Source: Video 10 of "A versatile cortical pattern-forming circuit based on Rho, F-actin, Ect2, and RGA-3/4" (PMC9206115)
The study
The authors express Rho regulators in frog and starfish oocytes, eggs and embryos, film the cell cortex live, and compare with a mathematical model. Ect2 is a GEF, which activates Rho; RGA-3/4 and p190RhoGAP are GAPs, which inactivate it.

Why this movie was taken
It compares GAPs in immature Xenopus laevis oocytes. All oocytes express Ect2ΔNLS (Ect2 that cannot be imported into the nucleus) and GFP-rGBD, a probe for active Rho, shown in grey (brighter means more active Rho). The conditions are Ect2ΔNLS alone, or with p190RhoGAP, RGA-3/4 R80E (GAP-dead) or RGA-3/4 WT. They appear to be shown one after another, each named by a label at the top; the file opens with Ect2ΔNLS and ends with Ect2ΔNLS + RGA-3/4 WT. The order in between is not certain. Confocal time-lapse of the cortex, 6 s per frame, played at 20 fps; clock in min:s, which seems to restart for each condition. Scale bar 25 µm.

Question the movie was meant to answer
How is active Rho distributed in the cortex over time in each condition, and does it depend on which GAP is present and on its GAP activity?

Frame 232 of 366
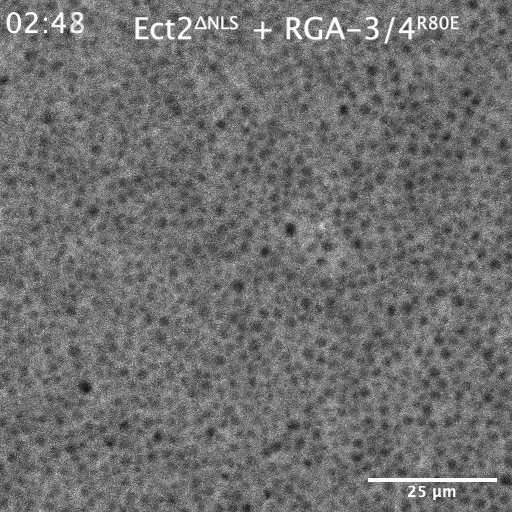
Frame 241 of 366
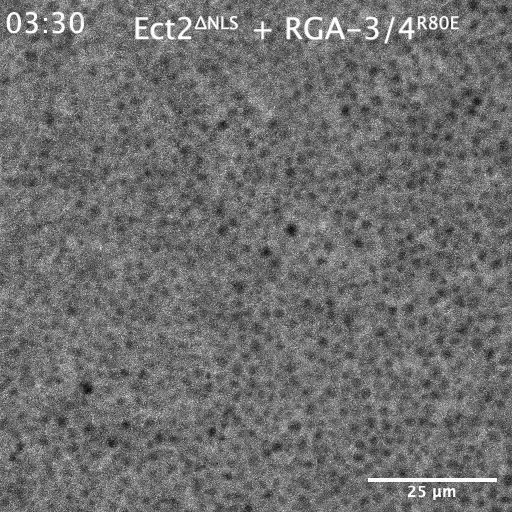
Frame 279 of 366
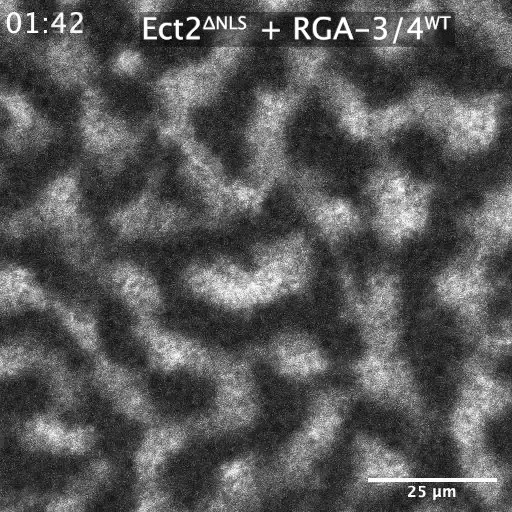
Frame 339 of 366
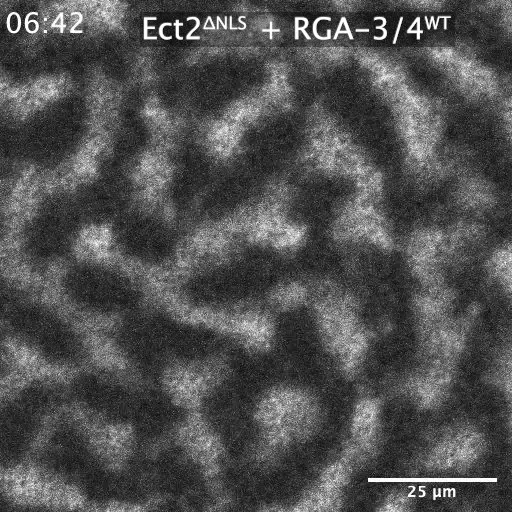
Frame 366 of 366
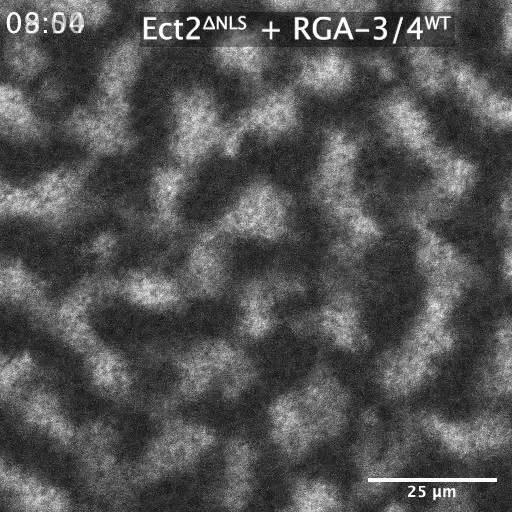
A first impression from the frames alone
Opposing Rho waves meet at nearly the same place in every cycle, and the meeting point is among the brightest. Seen: the kymograph shows about four stacked chevrons. Activity appears first toward both ends of the roughly 30 µm line and reaches the middle about a minute later, then goes dark. The vertex stays within a few µm, and the signal there is high in most cycles. Known: waves in excitable media annihilate on collision because each runs into the other's refractory tail. Inference: two steady sources, phase-locked to each other, would keep the collision fixed. The brightness could mean that activation from both sides adds before RGA-3/4 catches up. A single line cannot exclude a curved front crossing it.

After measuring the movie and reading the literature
Active Rho peaks brighter where wavefronts converge
In frog oocytes made to produce Rho waves, and in starfish oocytes, Rho activity tends to peak somewhat higher where wavefronts converge than where they spread (7 of 7 recordings, weak in two), and the repeated 'collision' first noticed is really two arms of one wave folding together at a slant.

Two limits first. Cause could not be tested: no front was manipulated, and RGA-3/4 and F-actin are not imaged here. And the claim of two waves colliding at a fixed point came out negative.

The chevrons are real. On the line at x=469, active Rho rises at both ends 45-50 s before the middle in 4 of 4 cycles; the latest point stays within about 1 µm, and it is among the brightest 3% of peaks in the field in all four cycles.

In two dimensions two arms from the upper and lower right join into a cusp whose bright tip moves left across the line. The phase gradient on the line points left in 4 of 4 cycles. A V-shaped front crossing a line gives this chevron, which is what the first reader named as refuting. The vertex is stable only over a few µm in x; at x=456, 488 and 496 it is not. Locked sources are not needed: the convergence map correlates 0.54 with itself after one period and 0.09 after three. The paper describes nearly periodic spiral turbulence, and Figs 4G and 7I plot such chevrons.

The brightness half survives as a correlation. In the main movie, converging sites peak higher at matched phase gradient (partial rho 0.39), in 16 of 16 field blocks and without the corner that prompted the question. It holds with rising-edge timing (0.49), within a pixel across cycles (0.21) and after allowing for preceding interval (0.37); troughs do not differ. Synthetic movies with the same phases but constant amplitude give about zero.

It repeats in 6 of 6 in-vivo segments of three other movies: partial rho 0.38, 0.27, 0.21, 0.14, 0.11 and 0.06, surrogates -0.04 to 0.01. Including the main movie that is 7 of 7 recordings, 4 frog and 3 starfish, with V8 and starfish at 66 ng/µl weak. Counting against it: the very highest convergence is often dimmer than the next bin, one of two simulations reverses the sign, and within this seam the brightest part lies slightly downstream of strongest convergence.

Two readings remain: activation from two sides lifts the peak, or locally larger, slower pulses make a site look convergent. Raised amplitude where waves meet is a known kind of behaviour in oscillatory media (recalled). I found no such measurement for Rho in the passages and searches made, so this is a modest new case, testable in the authors' model at full sampling.

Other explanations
1. Two steady phase-locked sources with head-on annihilation (first reader), ~0.05 at this site. Against: sideways passage through the vertex, vertex shifts at neighbouring x. For: none beyond the single-line chevron.
2. Fixed bright patch or illumination, ~0.05 as main cause. Against: troughs 0.03 and within-site effect 0.21. For: trough rho 0.19 in V11 in vivo 1; adding trough as a control lowers it only from 0.379 to 0.325.
3. Smoothing artefact. True of the phase-gradient relation (surrogate -0.92); not of convergence (surrogates -0.04 to 0.01).
4. Restitution: preceding interval correlates with peak (0.35) and with convergence (0.18), yet partial stays 0.37. Minor contributor.
5. Reverse causation: patches with larger, slower pulses reach peak late and look convergent, ~0.3. Weakened by rising-edge timing and within-site tests, not excluded; cannot be settled from these movies.
6. Generic wave-medium behaviour (amplitude larger at sinks). Compatible with the best explanation; recalled, not tested.

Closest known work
Nearest: PMC9206115 (opened), same movie: periodic spiral turbulence, chevron kymographs, defects and boundaries between wave trains. Left as new: the measured relation of Rho peak height to front convergence.
PMC8484676 (passages opened): modelled Rho wave domains in starfish oocytes with opposite travel in neighbouring domains; the passages on amplitude and interfaces do not report a peak difference at convergence.
PMC4905281 (one passage opened): Rho-actin waves as an excitable medium; nothing on convergence in the passage returned.
PMC12120260 (abstract opening only): cardiac electrograms compared at normal conduction and wavefront collision; similar comparison, different system.
Recalled, untested: raised modulus at Ginzburg-Landau shocks between spiral domains; altered cardiac upstroke at collision. Searches found no such report for Rho.

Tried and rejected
Fixed head-on collision: rejected. Splice or saturation: 0.26% of pixels >=254 including text; frame differences fluctuate every ~5 frames from frame blending, across the whole field. Peak against local phase gradient (-0.69): dropped, surrogate gives -0.92. Smoothing: four settings give partial 0.31-0.39. Recovery time: insufficient alone. Surrogate nulls for V3, V8, V11, missing at first, were run. Against the reading: weak V8 and V3 66 ng; one simulation reversed (-0.16); non-monotonic at highest convergence; vertex not stable at x=456, 488, 496; trough relation 0.19 in V11 in vivo 1. First spectrum ran out of memory, redone.

